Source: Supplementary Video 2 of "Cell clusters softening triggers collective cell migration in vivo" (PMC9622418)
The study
The authors work with the cephalic neural crest of Xenopus laevis embryos, a population of cells that migrates as a group. They measure and change the stiffness of the cells and of their substrate, alter microtubule acetylation, and study migration in embryos, in dishes and in simulations.

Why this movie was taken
It is a mosaic version of their ex vivo dispersion assay. One explant mixes control cells (label WT, not coloured) and "HyperAcet" cells (red), which express an α-tubulin mutant (K40Q) that mimics acetylation. Red marks cell identity, not acetylation level; the exact red label is not stated. In this assay, dissected explants are placed on fibronectin-coated glass; the caption says only "stiff substrate". Single panel: transmitted light with red overlay. One picture every 5 min, 140 frames (about 11.6 h), no printed clock. The scale bar is probably 120 µm (value from the matching figure).

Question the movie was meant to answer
In a mixed cluster, how does each of the two cell types behave over time?

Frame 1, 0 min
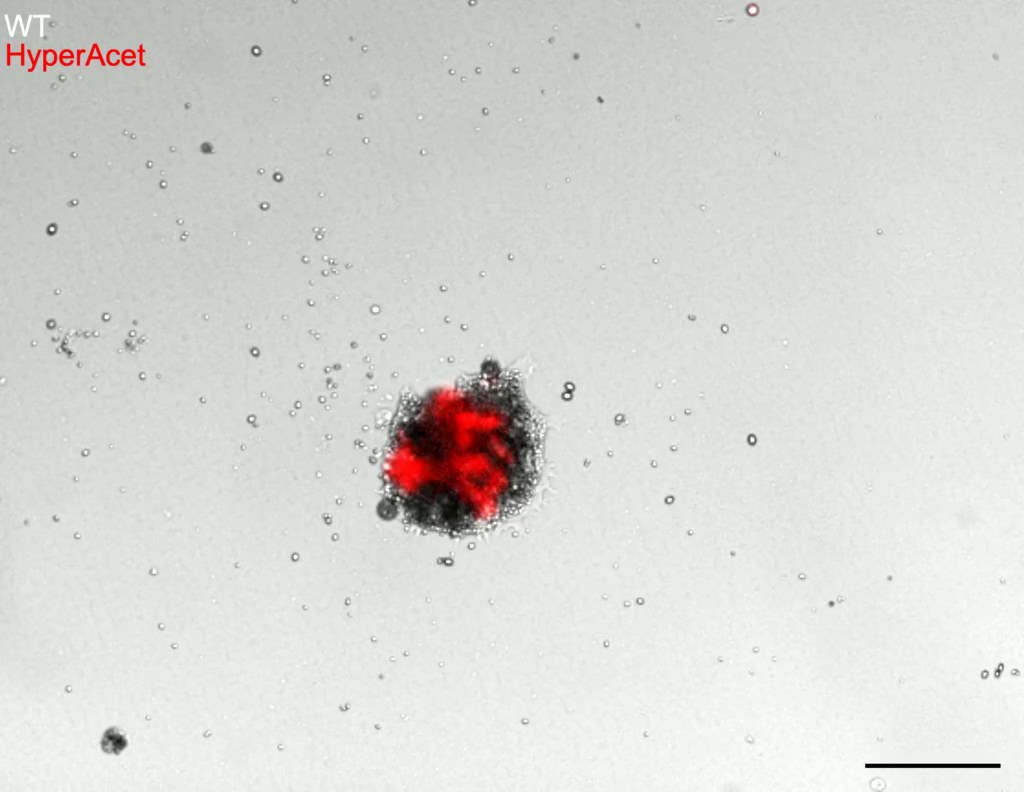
Cephalic neural crest cells are a migratory population that leaves the border of the neural plate and travels in groups to build much of the face. In a dish on fibronectin, such explants typically attach through integrins, spread as a sheet and then scatter. Rim cells extend lamellipodia toward free space, and contact inhibition of locomotion, helped by a switch from E- to N-cadherin, makes cells turn away from each other.

This explant mixes control cells with cells expressing K40Q tubulin, which mimics acetylation at lysine 40. Acetylation is thought to make microtubules more resistant to bending, and microtubules can also influence actomyosin contractility by holding or releasing the RhoA activator GEF-H1. The experiment therefore asks whether the tubulin state changes a cell's own ability to spread and leave when both types share one cluster and substrate.

The cluster is still compact, roughly 140 µm across, and so thick with yolky, pigmented cells that its core is opaque. It has begun to attach, as thin, short protrusions fringe much of its rim. The K40Q cells lie in patches through the interior and reach the edge in places, while unlabelled cells occupy most of the margin, a head start to remember when comparing who leaves first. No cell has dispersed yet.

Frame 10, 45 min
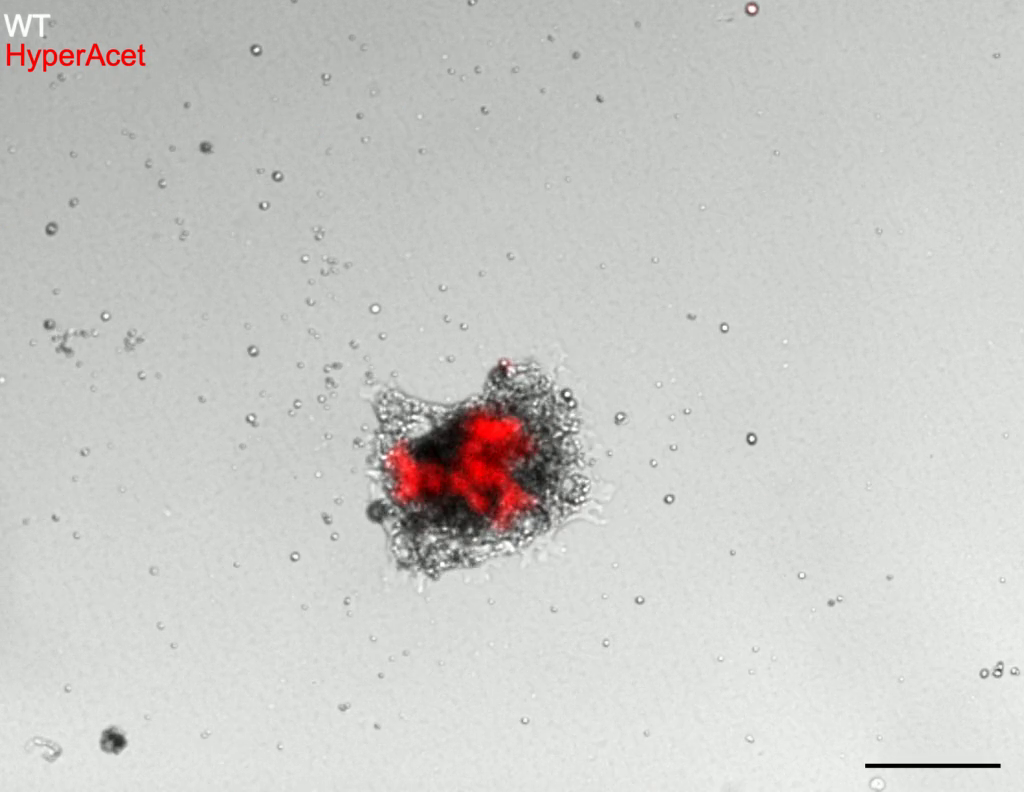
The explant is shifting from attachment to collective spreading. Rim cells grip the fibronectin and probably use Rac-driven actin polymerisation to push lamellipodia outward, drawing the cells behind them into a flatter sheet. Little changes for the first 15 min; from about 20 min the margin advances, and the explant reaches roughly 190 µm across. The rim has thinned enough to reveal individual yolky cells.

Spreading is uneven: unlabelled cells push out as broad lobes, while the margin between two of them bows inward into a smooth arc. That shape suggests an edge under tension between two adhesive anchors, with cell-cell junctions still holding, and no cell has clearly separated.

The K40Q cells remain mostly in the thick core, with one patch close to the rim but not leading a lobe. This could reflect weaker spreading, but their interior start explains it equally well, and thin labelled protrusions may be too dim to see.

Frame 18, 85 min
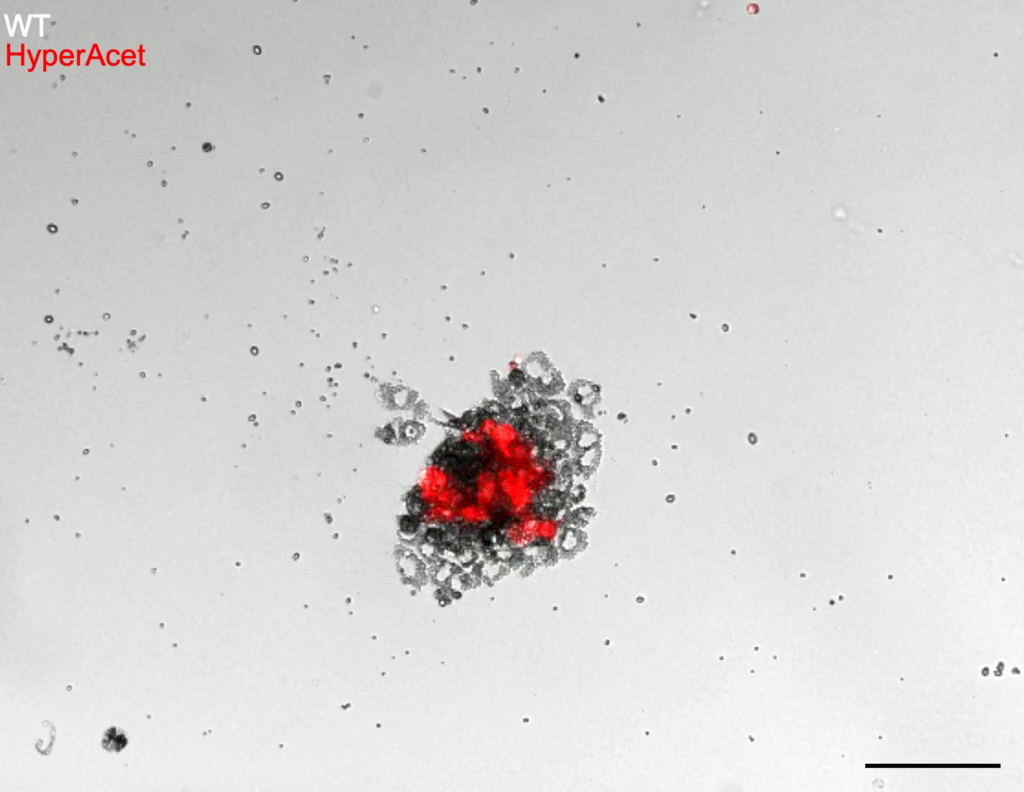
The explant has lost its first cells: a small group of unlabelled cells at the corner lobe, probably three, parts from the sheet between about 60 and 65 min. They then barely move, and the gap widens mainly because the main mass draws back from them. This suggests their fibronectin grip outlasted the junctions holding them to the mass, whose contractile tension was then released. The inward-bowed arc has gone and that flank is now straighter, supporting the earlier reading of an edge under tension. Spikes from the mass facing the group at 80–85 min could be retraction fibres or new protrusions.

On the opposite side, unlabelled rim cells form a flat, still cohesive fringe; a focus change between 55 and 60 min exaggerates how sharply they separate into individuals.

No K40Q cell has left. The patch nearest the break shifts inward by roughly 20 µm with the mass, while another approaches the opposite margin. Recoil and displacement of the whole core could carry both, so neither shift yet shows a tubulin effect.

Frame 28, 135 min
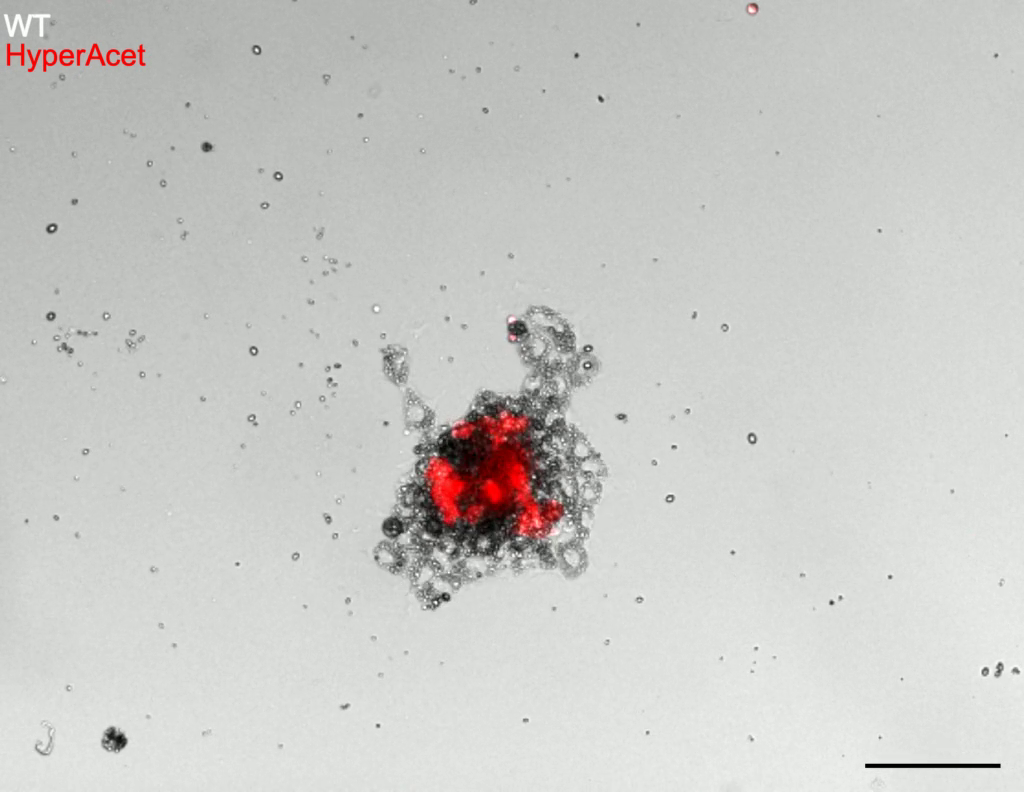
The unlabelled cells are alternating between scattering and rejoining. The separated group is again in contact with the main mass by about 105 min, after a rim cell of the mass spreads out from 90–95 min to bridge the gap, so the earlier "loss" was temporary. The spikes facing the gap were therefore more likely protrusions or surviving links than passive remnants. From about 110 min the inner cells settle against the flank while the outer one pulls away, still joined by a thin strand at 135 min. Contact inhibition would drive them apart, while residual adhesion, and possibly the C3a co-attraction known in Xenopus neural crest (PMC3272547), would hold or draw them back.

Nearby, several unlabelled cells advance about 40 µm as a narrow, cohesive stream, probably with front cells pulling on fibronectin while junctions keep followers attached. The tiny labelled specks at its tip look like fragments, not a K40Q leader.

The K40Q patches rearrange within the core, and the one nearest the rim changes shape but stays behind unlabelled cells. The difference in behaviour is growing, though starting position still confounds it.

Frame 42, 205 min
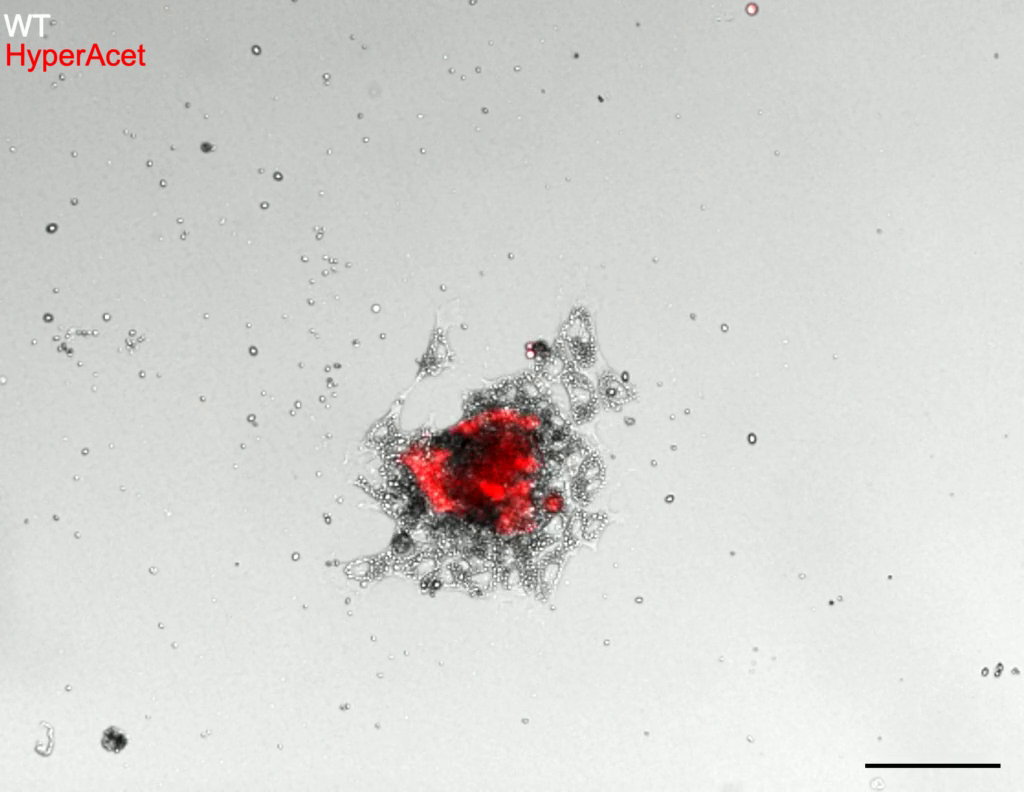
The unlabelled rim cells are now individualising: much of the margin holds smooth, taut arcs until about 180 min, but by 195–205 min cells along several flanks end in separate points and thin protrusions. Loosening junctions and contact inhibition probably drive this, though the cells have not dispersed. One sends a broad lamella out from the flank, longest at 180–185 min, and then shortens back by 195 min, and the stream stops advancing while gaps open between its cells. The former outer partner turns and elongates as its strand fades near 180 min; it is joined to the flank again by 205 min, so contacts still form and fail reversibly.

The K40Q cells remain grouped, but one patch extends roughly 20 µm toward the flank behind unlabelled cells, so they are not immobile. Another patch pulls inward, leaving a single rounded labelled body by about 165 min. It stays round among spread neighbours, which suggests poor adhesion, a position on top of the sheet, or a dying cell. Starting position still limits the comparison.

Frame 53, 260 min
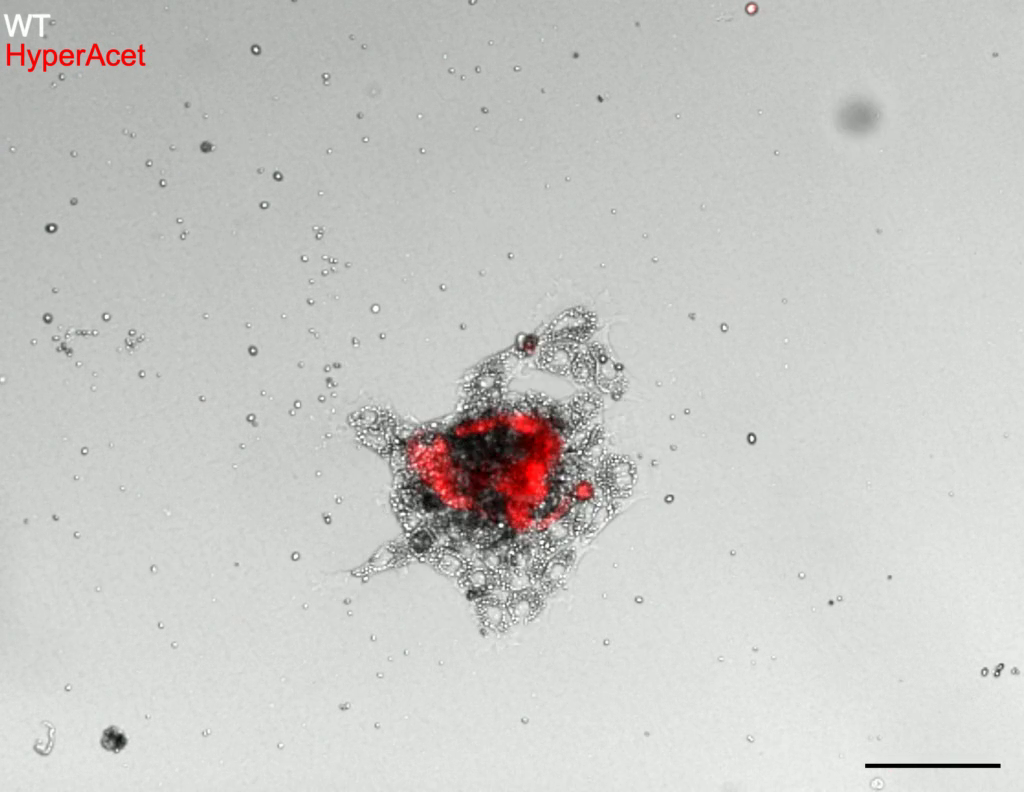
The unlabelled cells are still trading partners rather than dispersing. The outer cell loses its strand by 215 min and is briefly alone, but instead of fleeing it moves back toward the mass, while a rim cell bulges out to meet it; they touch by 225–230 min. Over the same minutes the stream's hold on the mass narrows to thin lamellae (215–235 min), until a stretched cell re-forms a broad link by 250 min. By 260 min unlabelled cells bridge flank and stream around a cell-free gap. Contact inhibition alone would not predict this return; chemotactic co-attraction, which draws nearby crest cells into clusters in other work (PMC3272547), or chance contact followed by N-cadherin adhesion, could explain it.

Elsewhere, unlabelled cells advance roughly 25 µm as a rounded, cohesive lobe, while a neighbouring corner narrows into a spike beside a concave margin, consistent with tension between adhesive anchors.

The K40Q cells stay mainly in the core, but from about 230–240 min a thin labelled arc appears between one patch and the rounded body, perhaps a K40Q cell elongating through the sheet. The body itself shifts about 30 µm outward yet stays round; about half of that matches the core's own shift, so it may be partly carried. K40Q cells can therefore probably change shape, but none has left.

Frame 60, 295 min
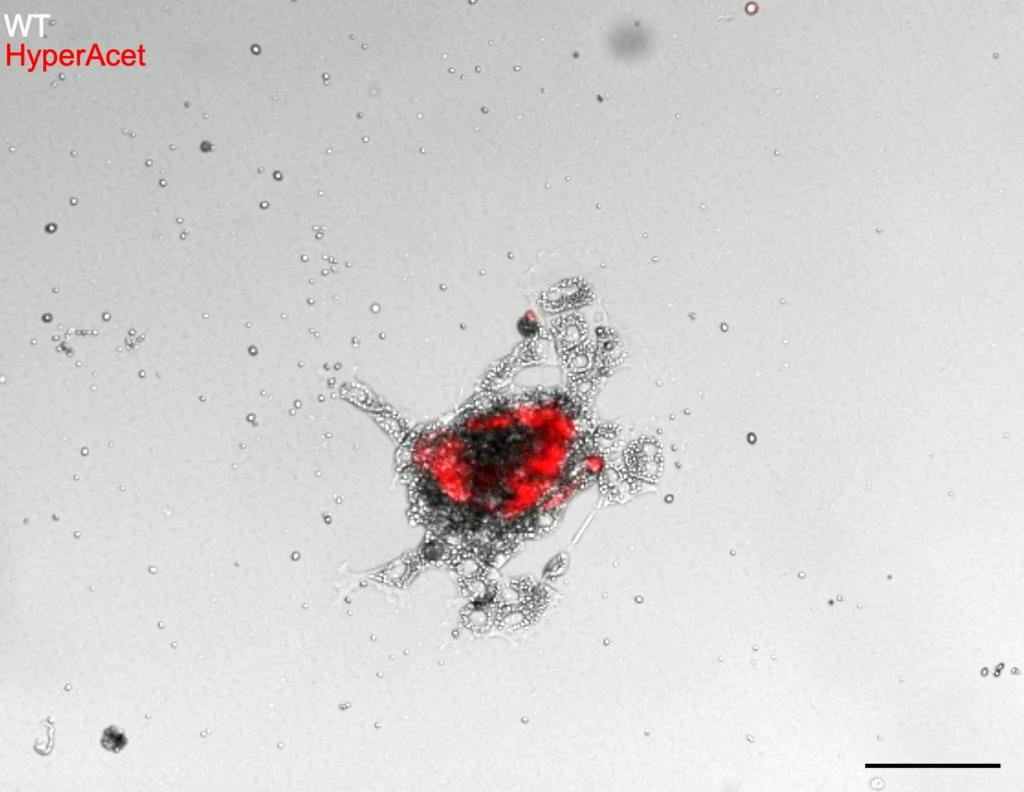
The unlabelled cells are now breaking the spread sheet into arms and small clusters. Until 270 min one flank keeps a taut edge; by 280 min a slit opens behind it, and the edge cells thin into a long strand between two groups moving apart. By 295 min a spindle-shaped cell remains at one end, its link to the strand barely visible. This suggests traction on fibronectin outpacing weakening junctions, with tension concentrated in the last links. Elsewhere, a rounded corner cell stretches into a narrow arm reaching about 30 µm farther out, and the stream's outermost cell parts from its neighbours by a narrow gap from about 280 min. Contact inhibition probably helps, but no cell has clearly dispersed.

The K40Q patches shift only slightly within the core, and the rounded body moves about 25 µm while staying round. As unlabelled neighbours pull away, that body and the elongated K40Q strip come close to free space, so starting position should soon explain less of the difference there.

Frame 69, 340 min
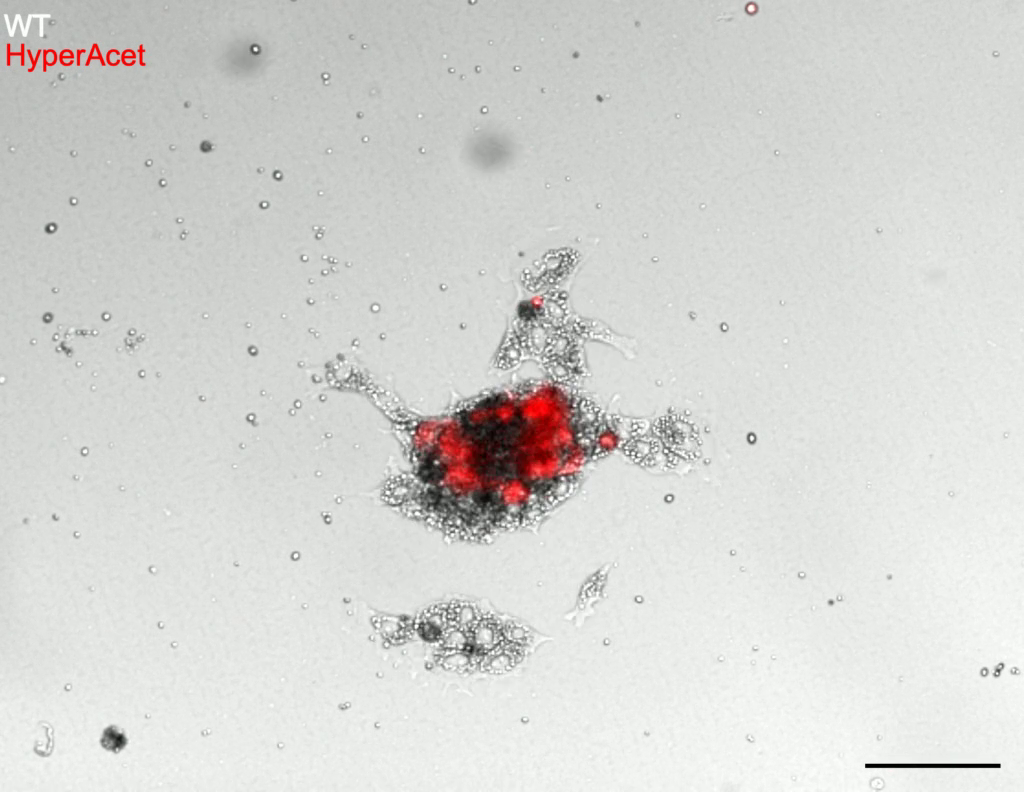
The unlabelled cells have made their first lasting break from the explant. By 300 min the spindle-shaped cell's strand has failed. The freed cell then spreads, becomes compact around 330 min and elongates again, so it cycles its protrusions without travelling far. A multicellular group also leaves: its broad connection narrows to a stalk by 315–320 min, thins to a thread at 325 min and parts by 330 min, leaving a gap of roughly 40 µm. The group moves outward and becomes more compact, so its own junctions outlast the link to the mass. Opposed traction probably concentrates stress on that last link, while N-cadherin adhesion, perhaps with co-attraction, keeps the group together.

Elsewhere, one side of the bridge around the cell-free gap breaks by 305 min, while the remaining arms stay attached.

The K40Q strip near free space shortens into the core, and a rounded labelled patch appears near that flank by 340 min. The earlier rounded body remains at an arm's base. Proximity to free space has not led these cells out, which favours weaker dispersal, although unlabelled cells still border most of the core.

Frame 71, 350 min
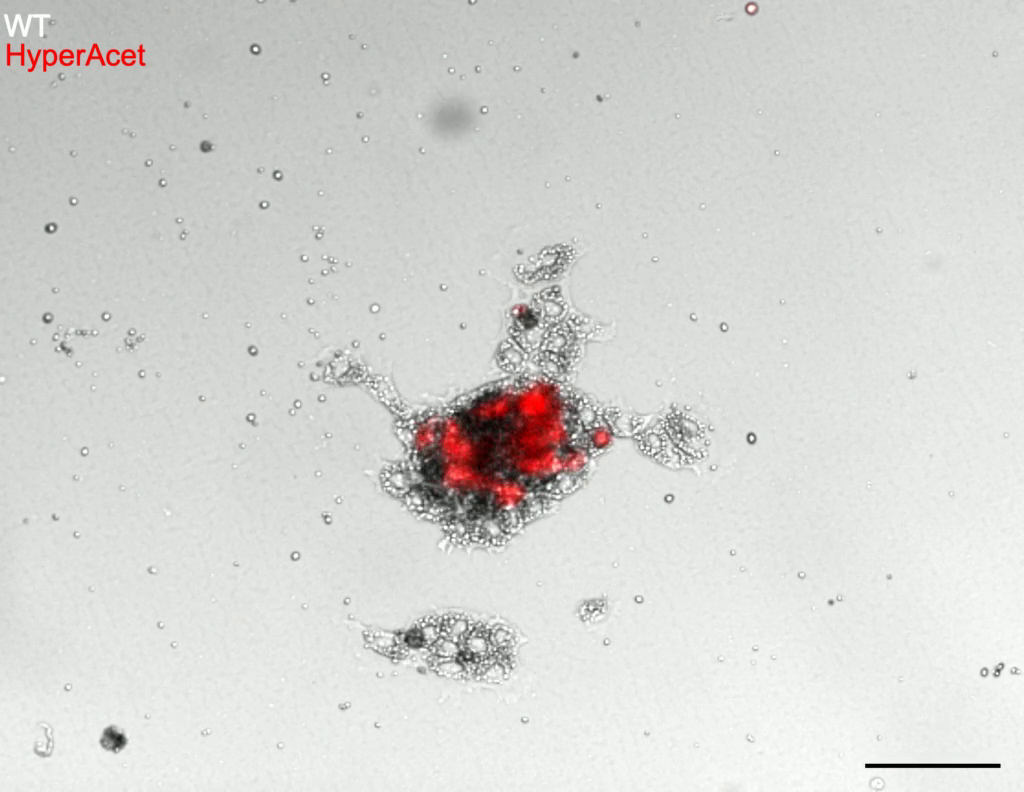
The unlabelled cells are still breaking links one at a time while rapidly cycling their protrusions. In the arm beside the rounded K40Q body, the broad neck thins to a narrow strand by 350 min as the outer cells gather into a compact cluster, much as the departed group did before its link failed. The stream's outermost cell opens a gap from its followers, though thin processes may still bridge it. Those followers draw in a side arm by roughly 20 µm and close up against the core, so contacts form and loosen within the same stream.

By 345 min the freed cell has collapsed from a spindle into a compact body, while the detached group withdraws the spike facing it. Contact inhibition through unseen fine protrusions could explain this, but no contact is visible, so independent retraction is equally possible.

The K40Q cells stay in the core. The patch near the lower flank loses its round outline, so it is probably deformable, while the rounded body stays with the core as the arm stretches away.

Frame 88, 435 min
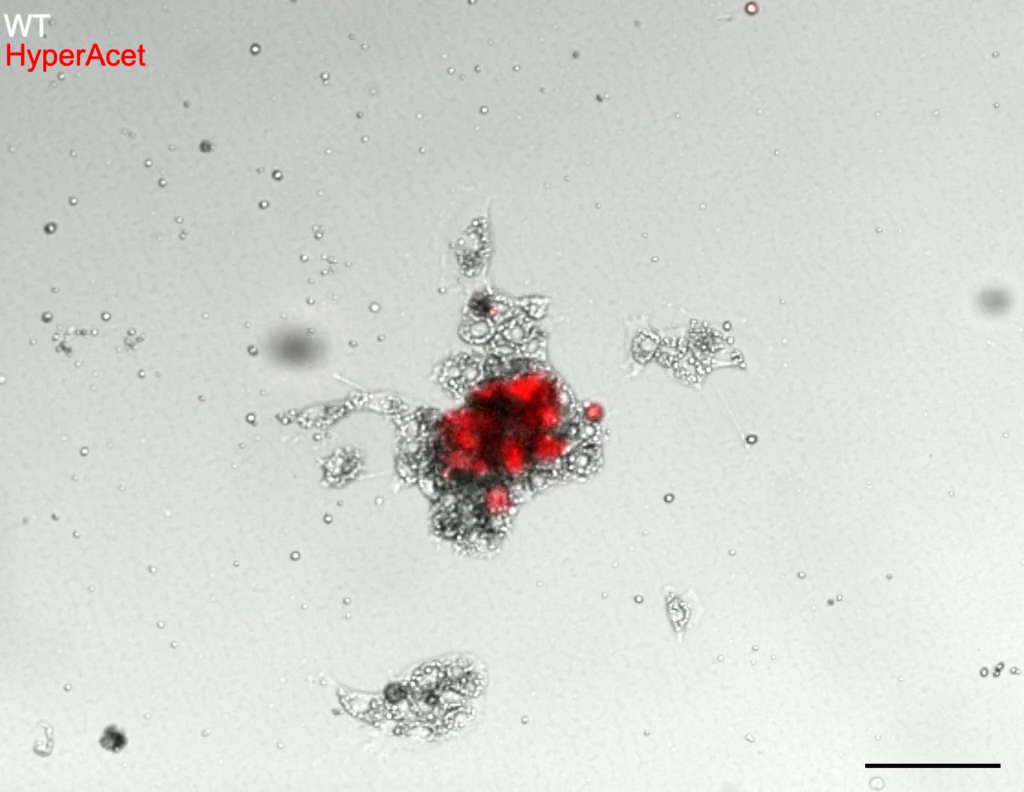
The unlabelled cells now leave by several routes, while the K40Q cells draw into a tighter core. The arm's thin neck does not simply snap: cells from the mass file into it by 365 min, and the chain then parts from the core by 395 min, between its innermost cell and the rim. The cluster moves off whole, so its internal junctions again outlast the link to the mass. On the opposite flank a long arm loses its base at about 405–410 min, leaving a narrow gap, and re-links by 420 min. Below it a single cell pushes out, thins its neck by 420 min and is free from 425 min except for a fine thread. A cell on the near flank extends similarly from about 370 min but is drawn back by 435 min, so the balance of traction and adhesion can still favour return.

The earlier freed cell now travels about 75 µm, so it is truly migrating, and the departed group moves about 50 µm farther away; contact inhibition explains departure better than sustained movement without contact.

The rounded K40Q body now faces open substrate yet neither spreads nor follows the departing cluster, though its health is uncertain. The lower K40Q patch bulges outward and becomes a compact body behind unlabelled cells. Simple lack of free space is becoming a weaker explanation for K40Q retention.

